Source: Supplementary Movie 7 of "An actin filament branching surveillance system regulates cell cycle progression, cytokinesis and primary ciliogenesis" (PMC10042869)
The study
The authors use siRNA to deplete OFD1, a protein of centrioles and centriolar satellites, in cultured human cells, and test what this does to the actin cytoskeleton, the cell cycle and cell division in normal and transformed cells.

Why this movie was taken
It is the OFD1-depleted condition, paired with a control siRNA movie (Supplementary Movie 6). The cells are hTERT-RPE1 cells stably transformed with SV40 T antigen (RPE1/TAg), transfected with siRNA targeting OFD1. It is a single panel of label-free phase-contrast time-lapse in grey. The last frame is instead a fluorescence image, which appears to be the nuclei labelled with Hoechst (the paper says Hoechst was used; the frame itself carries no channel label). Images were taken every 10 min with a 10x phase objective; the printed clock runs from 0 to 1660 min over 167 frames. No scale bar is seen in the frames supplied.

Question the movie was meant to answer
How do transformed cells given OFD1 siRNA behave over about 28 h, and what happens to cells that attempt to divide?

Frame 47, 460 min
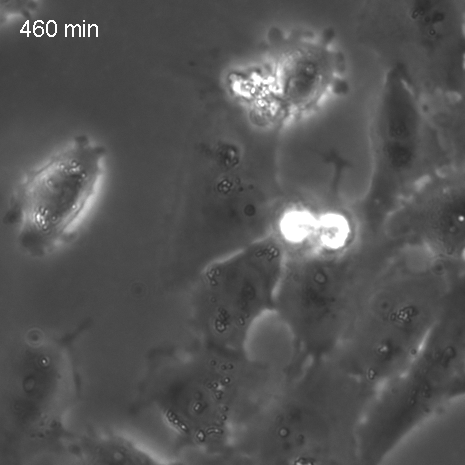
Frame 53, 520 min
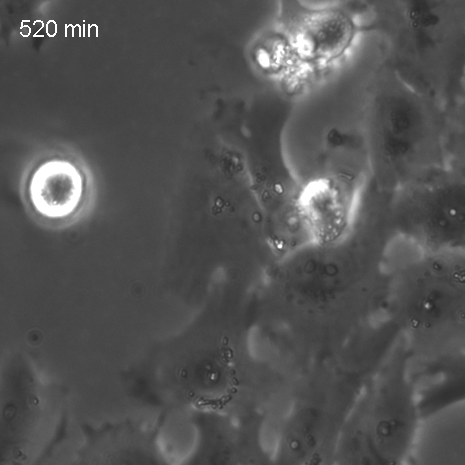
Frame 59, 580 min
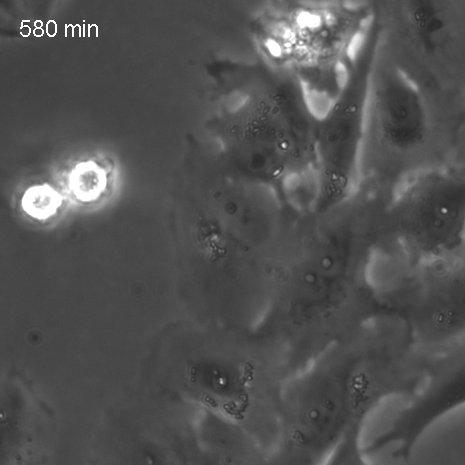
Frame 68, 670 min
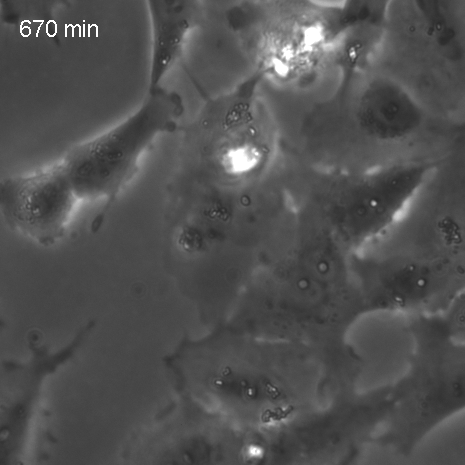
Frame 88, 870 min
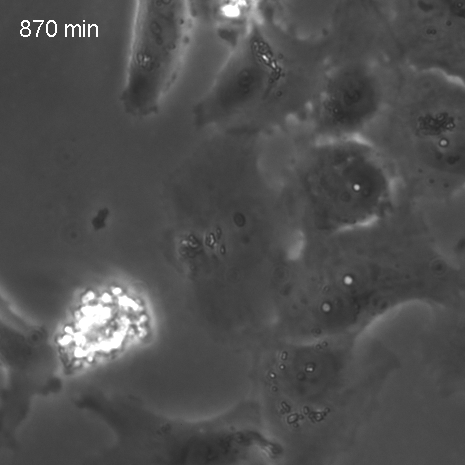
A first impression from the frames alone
An orderly division reverses late, after both daughters have re-spread. The cell is a sphere for about 30 min, furrows evenly by 540 min, and both daughters flatten by 620-640 min. A bright cleft lasts until 690 min, opens at 700 min, and two nuclei then travel in one outline. Ingression looks normal, so the weak step is probably bridge maintenance or abscission. Pulling by the migrating daughter could have helped to reopen the bridge. This differs from the other failure, in which the lobes merge while still rounded, so OFD1 depletion may expose two separate weak points.

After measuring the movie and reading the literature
A nearly divided cell merges back together
One human cell lacking OFD1 pinched into two, both halves flattened, and about 160 minutes after pinching they ran back together as one cell with two nuclei; the authors already mark this very cell in their Fig. 5d as a failed division.

What cannot be tested comes first. This cell has no membrane, midbody, DNA or actin label while it divides, and there is no rescue. The controls are few, and several end before 160 min after furrowing. The cause of the late merger, and whether its lateness depends on OFD1, therefore stay open.

What is seen: one cell of four divisions followed in Movie 7 pinches into two at 540 min and flattens on both sides by 640 min. The halves drift from 41 to 75 pixels apart, with a bright wedge between them. At 700 min the neck widens, from at most 15 pixels to 22, then 37. From 710 min two nuclei lie about 30 pixels apart in one outline that moves off as one cell. The brightness barrier between the halves drops at 700 min, and this survives changed centres and bands. The reversal is real, about 160 minutes after furrowing.

Of the other three divisions, one merged while rounded, one rejoined while rounded with an unclear outcome, and one completed.

Corrections: the division was not orderly, since both lobes blebbed heavily. The cleft was a one-sided wedge beside a remaining neck. I favour a neck that never sealed, but only at about 60%. The barrier before 700 min (77-95 grey levels) lies below a control sister boundary in my first band (100-140), yet a wider band lowers two of five control frames to 91 and 95, which overlaps. Regression of a fully formed bridge remains possible. Pulling as the cause is not supported: the neck opened as the halves came together.

The late form did not repeat: 0 of 2 OFD1-depleted divisions in Movie 9, one of which regressed early and one of which was unclear, and 0 of 5 control divisions, three too briefly followed.

The source paper already uses this cell. Fig. 5d marks it with orange arrowheads, on a clock set back 130 minutes, as mitotic failure. The text says such cells form a furrow, fail to finish, flatten and become binucleate, with ring defects at onset or contraction. Fig. 5f shows another furrowed at 85 min with two nuclei marked at 215 min. Supplementary Fig. 5 does not address timing.

Late regression is known after Cofilin-1 depletion and with chromatin bridges. What is left is one cell's unreported timing. Two separate weak points cannot be inferred from it.

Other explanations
(a) Complete ingression, then regression of a formed bridge (first reader), about 35%. For: well-separated lobes at 570-600 min and the 160 min wait; my route measure does not exclude a closed boundary. Against: broad flattened neck by 610-640 min and a one-sided wedge. No midbody can be resolved.

(b) Two aligned or overlapping sister cells, about 7%. For: no membrane marker. Against: robust drop of the boundary to 62-69, below all control values measured including the wide band (91 or more); nuclei about 30 px apart; one moving outline.

(c) Pulling by the migrating half reopened the neck: not supported. Separation grew (41 to 75 px) while the neck was narrow; it widened when the halves came together. One event, order only, so not excluded.

(d) Trapped chromatin, about 10% as contributor: untested, no DNA label. Late merger from this cause is published.

(e) Background failure unrelated to OFD1, about 10% for this one cell. Fig. 5h shows few control failures and many in siRNA cells, but does not sort them by timing.

(f) Two distinct weak steps: cannot be judged from one late and one clear rounded merger (frames 17-25). A single graded ring defect would give both.

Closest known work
Nearest: PMC10042869 (source; opened in passages, Fig. 5 and Supplementary Fig. 5). Same cell and same fate, reported as cytokinesis failure. Left over: only the detail that this cell's halves flattened before reopening about 160 min after furrowing. It cites an earlier screen with a binuclear/polylobed phenotype after OFD1 knockdown (not opened).

PMC10908825 (opened in passages): after Cofilin-1 depletion about 22% of dividing cells become binucleate, about 40% of these by late bridge regression, often after 250 min; it says continuous CK666 did not give binucleate cells. Same: late regression in actin-perturbed human cells. Differs: gene and cell line.

PMC3343085 (opened in passages): chromatin bridges; binucleation at about 34 min, or at 4.6-12 h, after anaphase. Same: late merger. Differs: cause.

PMC5412395 (review, opened in passages): v-Src causes furrow regression and binucleate cells.

PMC9730121 and PMC5823655 (abstracts only): tension can inhibit or drive abscission.

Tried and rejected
Spliced or repeated frames: rejected. Two aligned cells: disfavoured. Pulling opens the neck: order of events is the reverse. Using the least-bright route to prove an open neck before 700 min: weakened by my own check, since two control frames fall to 91 and 95 with a wide band. Second late reopening: none in Movie 9. Confirming the authors' link to the final Hoechst pair: not possible, the cell leaves the crop for about 28 frames.

